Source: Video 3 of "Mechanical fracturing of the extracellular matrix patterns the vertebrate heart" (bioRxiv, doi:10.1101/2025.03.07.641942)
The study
The authors ask what sets where heart muscle cells leave the ventricle wall in zebrafish embryos, using live imaging of the heart and its extracellular matrix, perturbations and modelling.

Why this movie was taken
The early ventricle lies too deep to image well, so the authors cut away the part of the embryo anterior to the otic placode and let the rest (a 'body explant') recover for an hour in supplemented L15 medium. Some explants were then kept overnight in E3 medium. This whole-mount movie is a check of the method. Top row: 24 hpf; bottom row: 48 hpf, 24 hours after surgery (hpf, hours post-fertilization). Columns, left to right: brightfield, kdrl:eGFP (magenta, endothelium including endocardium), gata1:DsRed (yellow, blood cells). Each panel shows two fish, apparently a body explant (left, smaller anterior end) and a sibling control (right); they are not labelled. Acquired at 12.3 frames per second; no clock or scale bar is shown.

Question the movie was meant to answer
How do the heart and blood flow in body explants compare with those in control siblings at each stage?

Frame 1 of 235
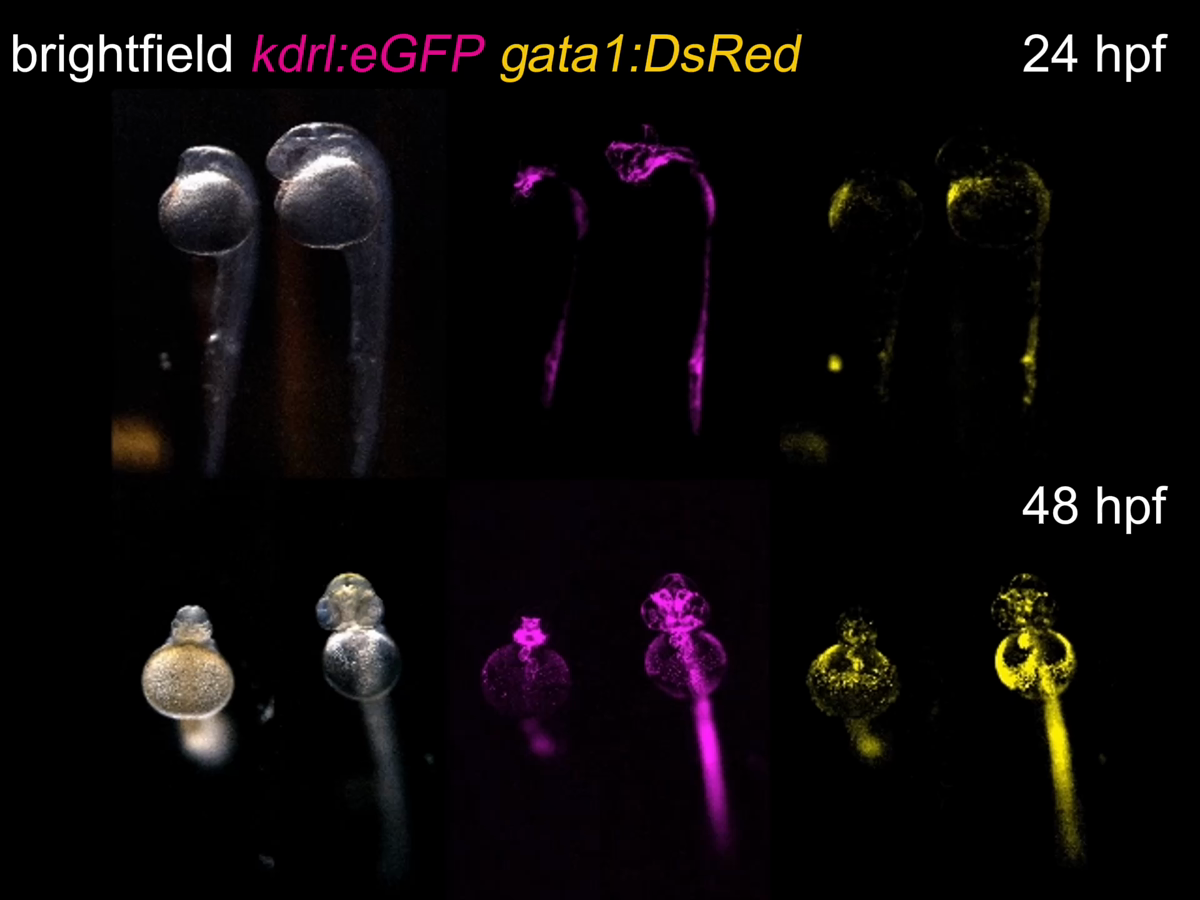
The zebrafish embryo is a closed circuit at the stage when it starts to run. The heart's myocardium contracts around its endocardial lining and drives blood through the head arteries and dorsal aorta. Blood returns through the tail and trunk veins, then across the yolk in the common cardinal veins to the inflow. In other work, beating and first circulation begin at about 24 hpf, and by 48 hpf the heart is looped and chambered. Removing the head in front of the ear takes away a large vascular bed but should spare the heart, so the test is whether the pump still fills and drives flow.

At 24 hpf, the explant keeps kdrl-positive vessels in the trunk and tail but only a short anterior patch, whereas the control's endothelium extends through the head. Gata1 cells lie over the yolk and in the tail of both, though yolk autofluorescence may add signal. By 48 hpf, the control's blood fills broad, paired tracts over the yolk, probably the common cardinal veins, and its trunk. The explant's cells are sparser and more scattered, with a midline cluster probably at the heart; its short, blurred tail probably tilts out of focus. One frame cannot show beating or flow.

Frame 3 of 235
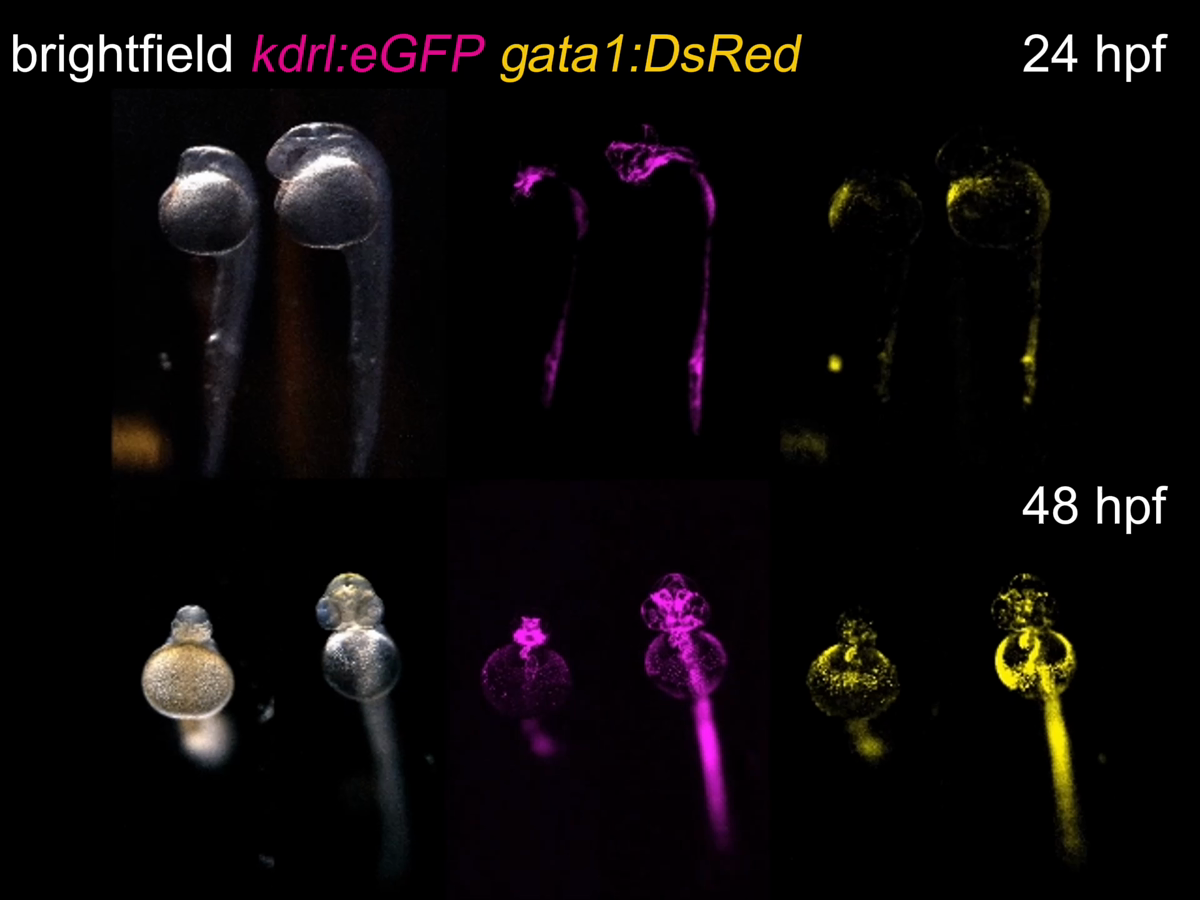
The 48 hpf hearts are moving blood in both fish. Each acquired image is shown for two frames, so this step spans one image, about 0.08 s. In that time the gata1 cells inside the control heart go from a rounded pool beside the midline to a longer, hooked column. The explant's smaller midline pool likewise changes from a patchy cluster to a curved, more compact one nearer the head. This supports the earlier guess that the cluster lies in the heart. Blood is probably shifting between chambers as the myocardium squeezes one and the other fills. In other work a 48 hpf heart beats about 137 times a minute (PMC13262856), so this would be roughly a fifth of a cycle. Which chamber is contracting cannot be told yet, nor how much blood is ejected.

The reshaping suggests that the explant's pump survived surgery and still receives blood, despite its sparser supply. At 24 hpf the explant's anterior kdrl patch also changes: an open endocardial loop at the front of the yolk closes up, a first sign that this heart is contracting too. The control's 24 hpf heart barely changes in this step.

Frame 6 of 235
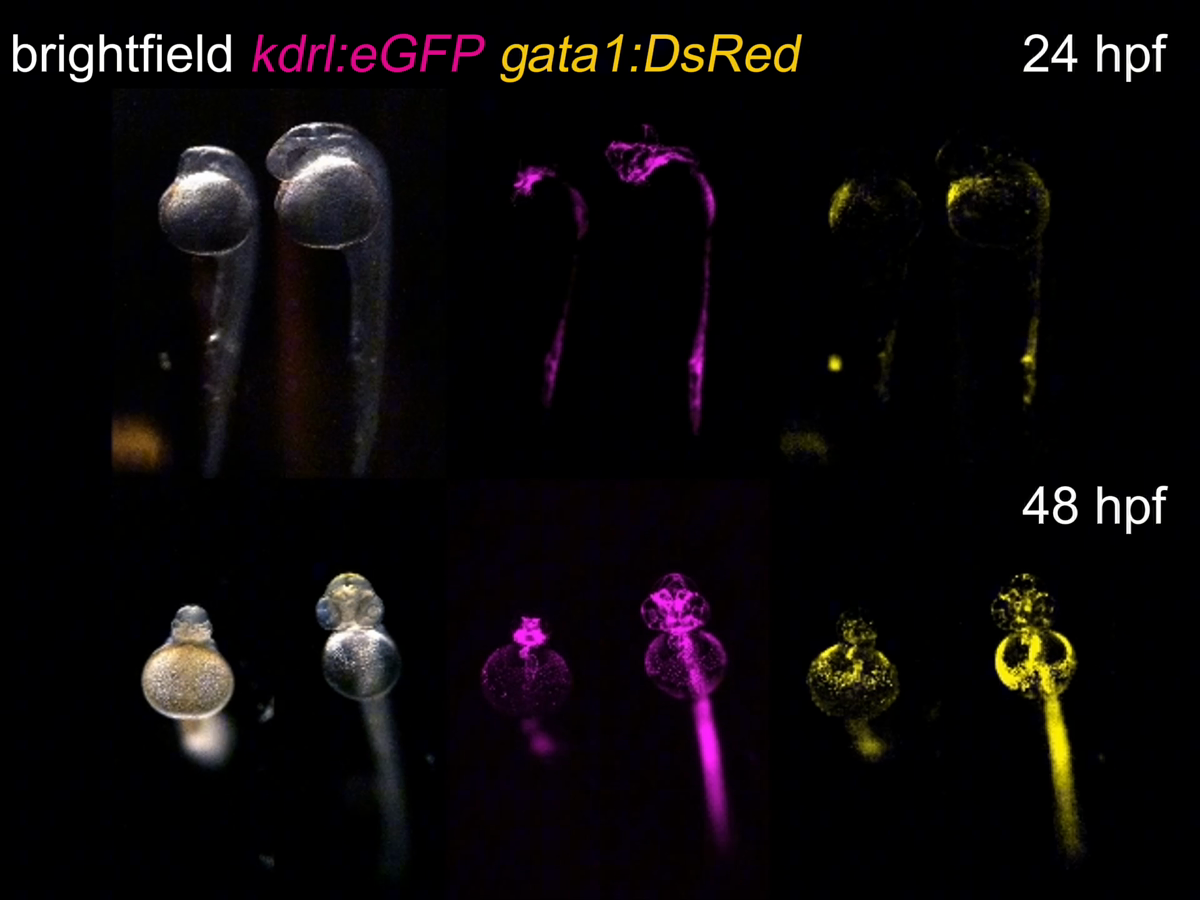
The 48 hpf hearts go on shifting blood between compartments, and the explant's heart does so as well as the control's. Over about 0.16 s, the control's hooked column of gata1 cells loses its hook and becomes a broader, straighter mass with more cells toward its yolk-side end. In the explant, the curved pool near the head shrinks while a separate bright patch of cells gathers just behind it, at the yolk margin. One region emptying as a neighbour fills is what alternating chambers produce: the head-side pool is probably the ventricle ejecting, and the yolk-side patch the atrium refilling from the veins.

The kdrl-positive vessels of the head and trunk hold their shape, so the blood is moving rather than the whole animal. Within the explant's heart the endocardium shows two sacs, a small one under the head remnant and a larger one on the yolk, so the chambers can be made out there. At 24 hpf the control's endocardium now deforms at the front of the yolk as well, just after the explant's did. Both younger hearts are therefore moving.

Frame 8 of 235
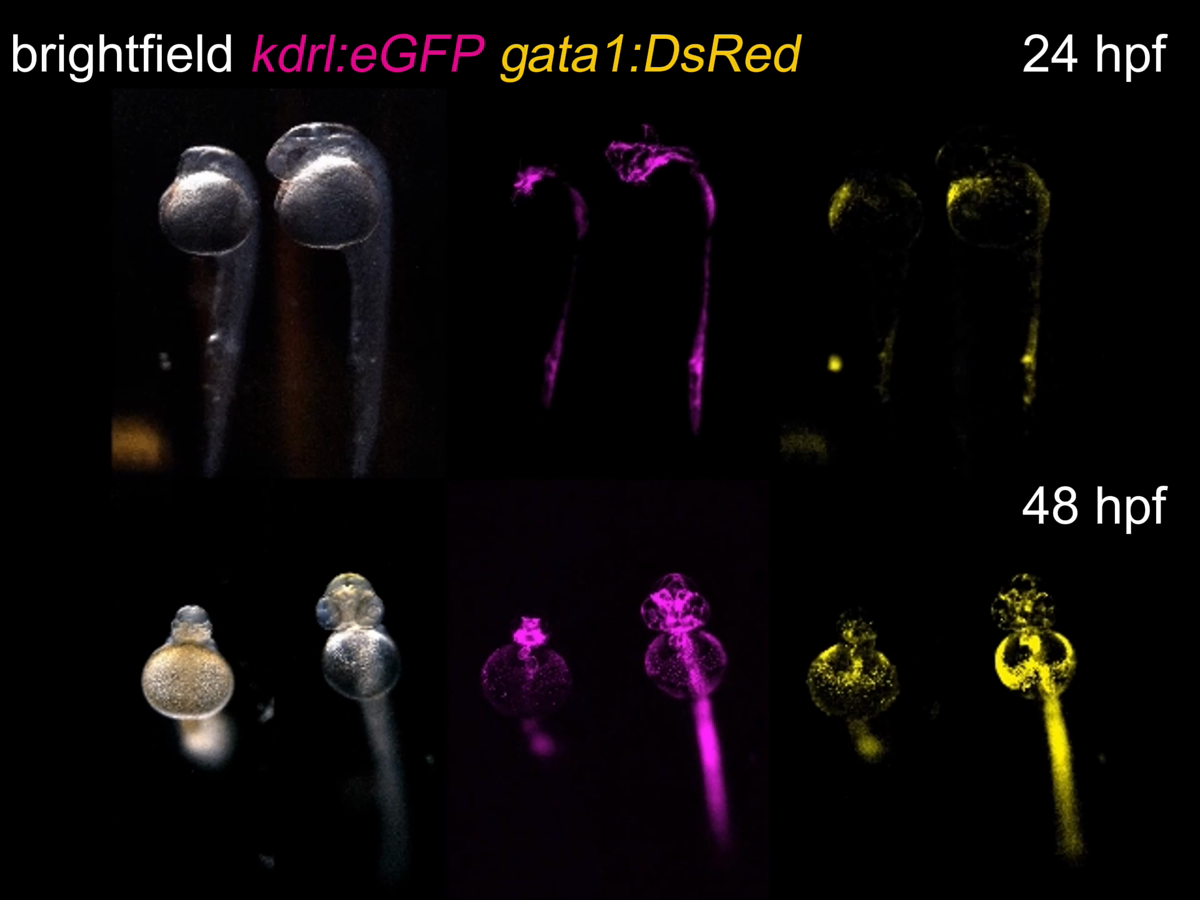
The control heart at 48 hpf is now passing blood from its yolk-side chamber toward its head-side one. Over about 0.08 s, the rear of the broad gata1 column empties and the cells mass near the head end, joined across the midline to the small pool there. That headward transfer fits the atrium squeezing blood into the ventricle.

The explant is at a different point of its beat. Its head-side pool fades as the ventricle finishes emptying, while the patch at the yolk margin extends headward as a midline column. That weakens the idea of static pooling there and fits the atrium filling from behind. The explant's endocardial sacs swap size too, with the head-side sac now rounder and the yolk-side one narrower. This is opposite to what the gata1 panel shows at the same frame, so the two markers were probably recorded separately and only their sequences, not their timing, can be compared. At 24 hpf the control's endocardium is at its most deformed, while the explant's has settled back.

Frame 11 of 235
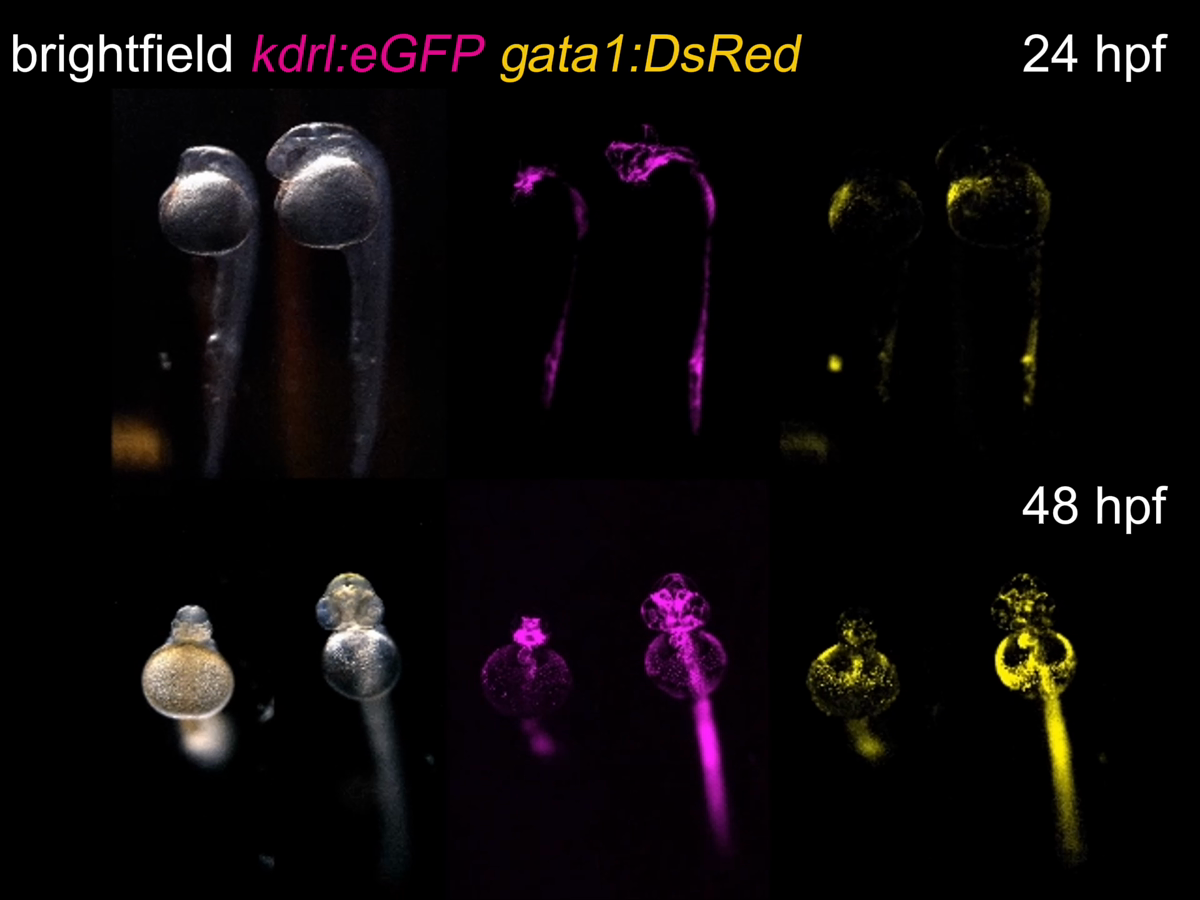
The control heart at 48 hpf completes its first beat of the movie. Over about 0.08 s its gata1 cells finish moving out of the yolk-side column and draw into a compact, rounded pool near the head end, with a narrow connection behind it. The ventricle has probably filled as the atrium emptied. The pool looks as it did at the start, five acquired images or about 0.4 s ago, which suggests a little over two beats per second, the usual range for this age.

The explant's yolk-side column stays and becomes slightly denser while its head-side pool remains nearly empty, so its atrium is probably still filling. It has not yet returned to its starting state, so its beat is longer than its sibling's. Blood still fills the control's yolk tracts densely, whereas the explant's cells stay scattered. At 24 hpf the control's endocardium is relaxing back toward its starting shape and the explant's stays at rest, so each younger heart has shown one deformation so far.

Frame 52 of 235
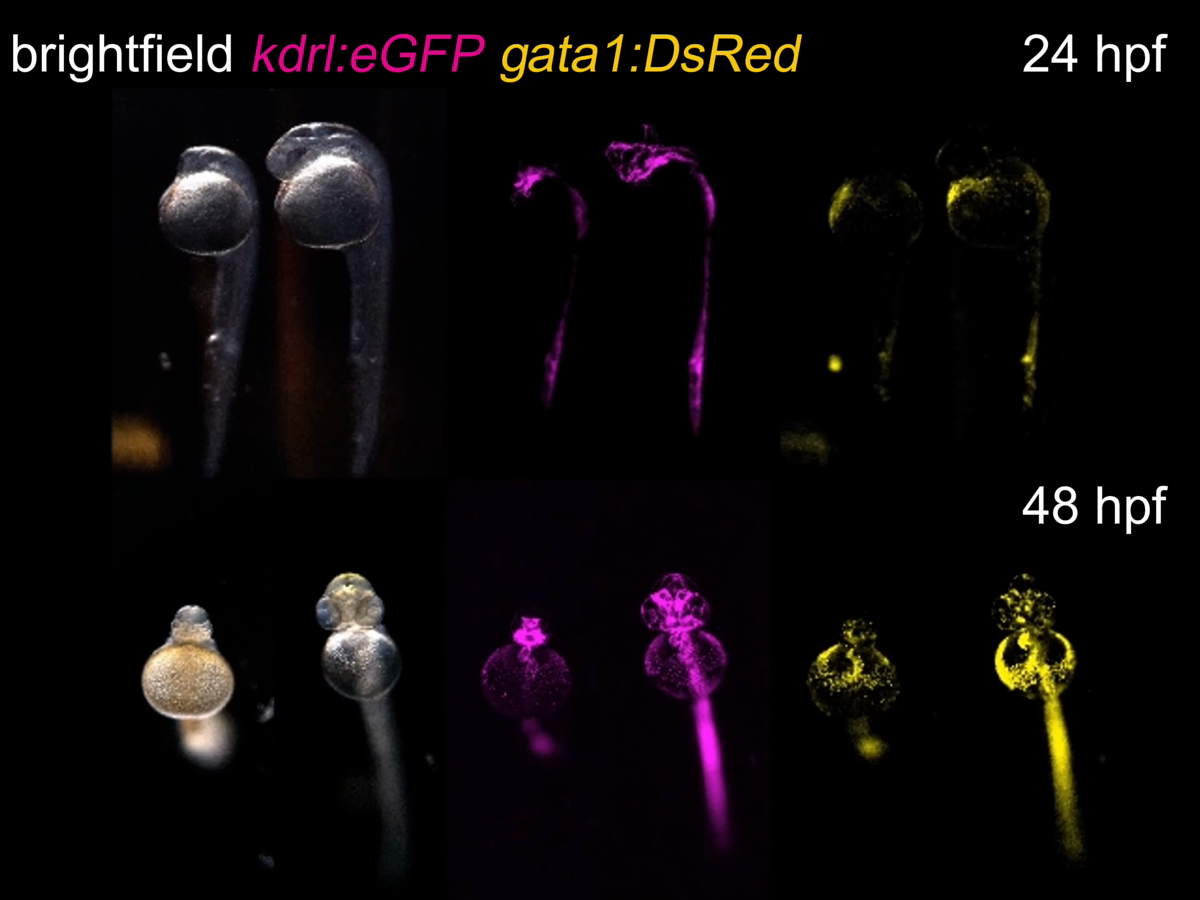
Over about 1.7 s, both 48 hpf hearts keep beating without gaining or losing much blood, and the control's is faster. The control's gata1 cells gather in a head-side pool, stretch into a hooked column toward the yolk, and draw back into a pool within about 0.4 s, or four beats in this interval. The explant's blood alternates between the same two places about every 0.53 s, roughly three beats. A ventricle and atrium filling in turn explain this; neither chamber empties for good nor becomes congested.

The 24 hpf hearts beat too. The endocardium deforms briefly at the front of the yolk about every 0.65 s in the explant and 0.73 s in the control, slower than at 48 hpf, as expected of a younger pacemaker. Circulation is also running in the 24 hpf control, where patches of gata1 cells travel headward along the trunk and tail while the body stays still, probably returning in the axial veins. The explant's tail holds few cells, and its flow is only faintly suggested so far. At 48 hpf the explant's yolk and head remnant still carry fewer cells than the control's.

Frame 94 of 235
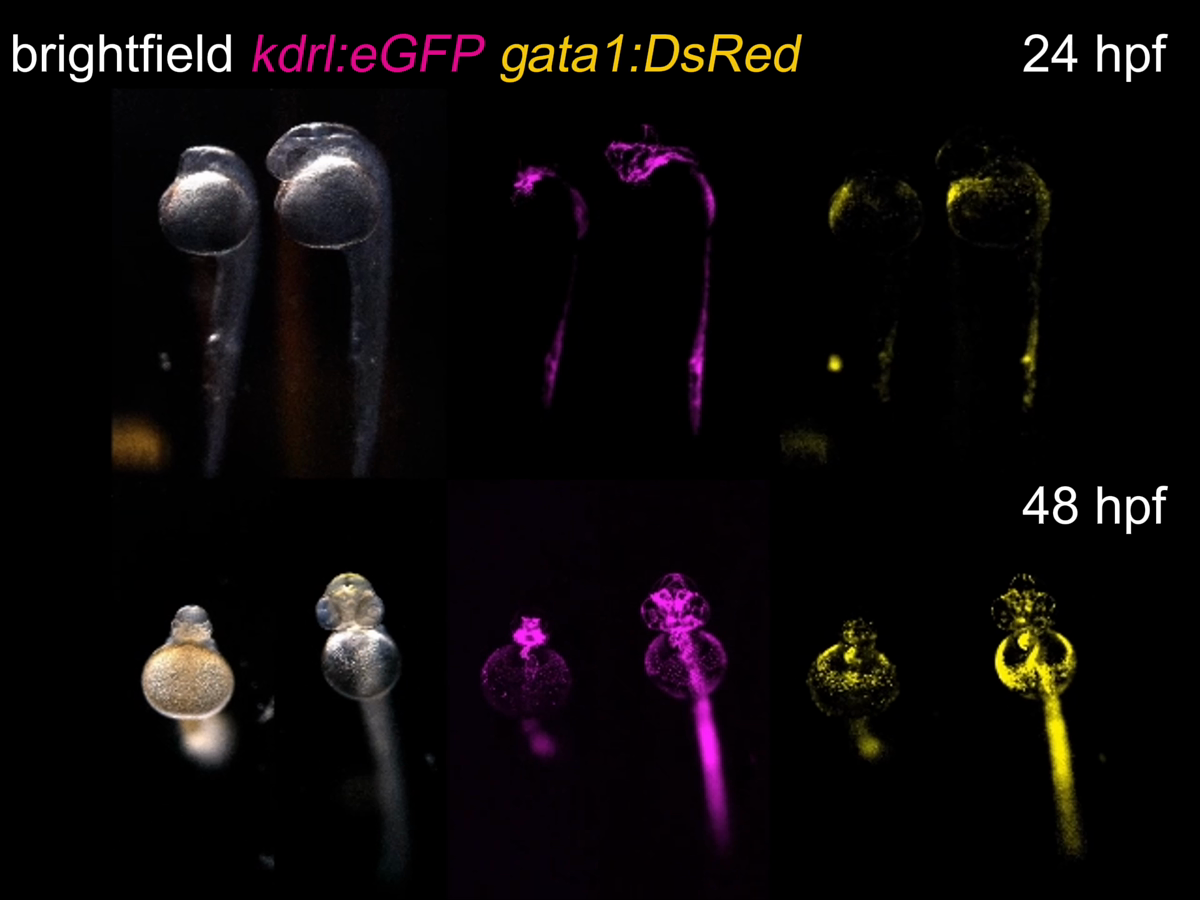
The explant's heart at 48 hpf keeps a regular beat, somewhat slower than its sibling's. Over about 0.5 s, its gata1 cells leave the head-side pool, fill a column on the yolk side, then bend headward back into a compact pool. The control's blood goes through the same sequence in about 0.4 s. In this 1.7 s the explant makes about three beats and the control about four. Both are near rates reported for this age, so neither chilling nor anaesthesia need be invoked; the explant's slower rate could reflect surgery, a slight developmental delay or ordinary variation.

After some 3.8 s of recording, neither heart has drained or become congested. Blood over the explant's yolk remains sparser, so its beating looks preserved while the volume it moves is probably smaller.

At 24 hpf both hearts go on beating at their earlier rates. Gata1 cells now clearly creep headward along the explant's tail as well as the control's, at similar speed, which fits venous return. Blood therefore circulates in the explant soon after surgery.

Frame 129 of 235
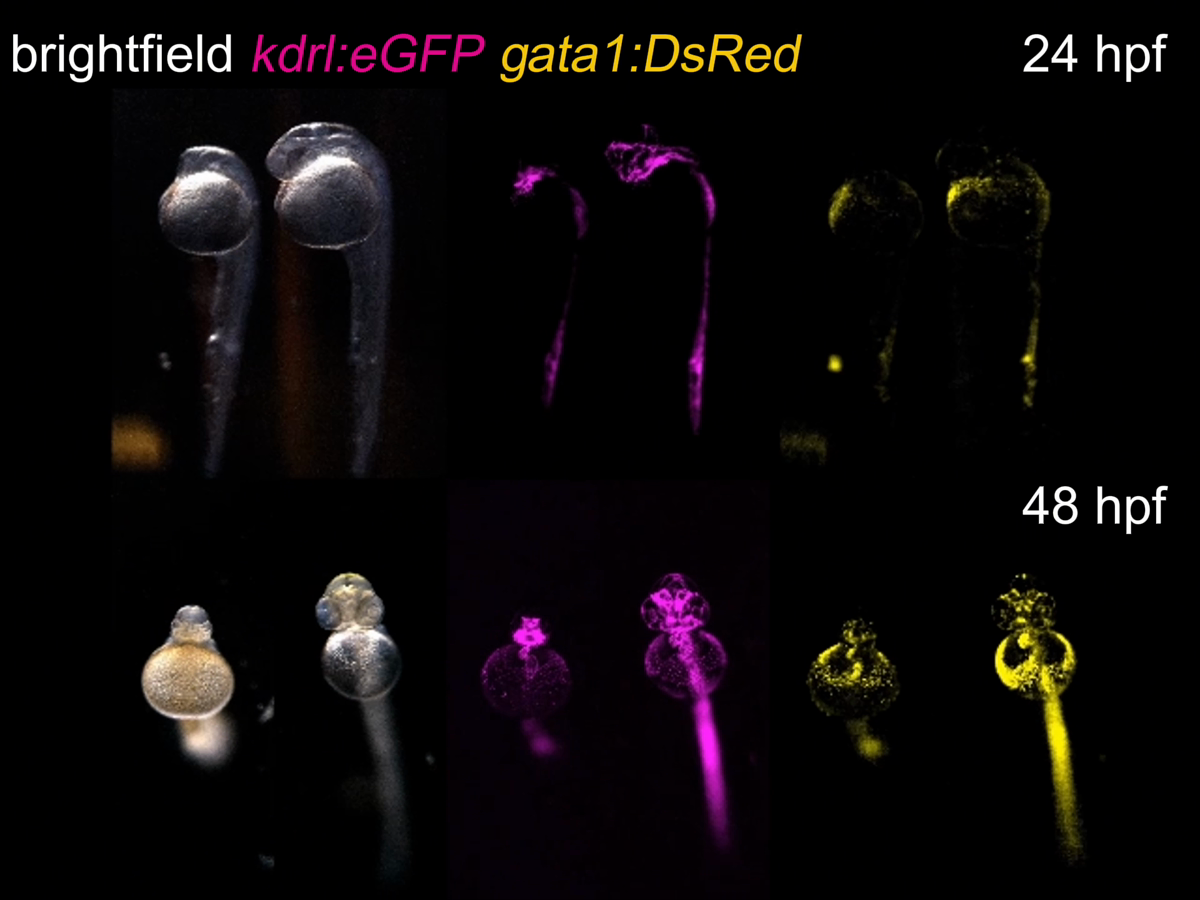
The explant's heart at 48 hpf keeps a steady supply of blood through two more beats, now about 5 s into the recording. Its midline gata1 cells still pass from a yolk-side column to a head-side pool and back, while the control makes nearly three such cycles. A brief standstill in the middle of this interval affects both 48 hpf fish at once, and each beat resumes where it stopped, so it is a held image and not a pause of either heart. Because the two rates differ, the hearts drift through different points of their cycles.

Cells in the explant's yolk now show their direction. They run down the arc along the side of the yolk, turn toward the midline and enter the heart from behind, then move headward through it. The control's denser tracts follow the same route, as expected of the common cardinal veins. Venous return is therefore real in the explant, though thinner.

The 24 hpf hearts keep beating through the standstill, and gata1 cells keep moving headward along both tails. Head and trunk vessels hold their shape; only the cardiac endocardium moves.

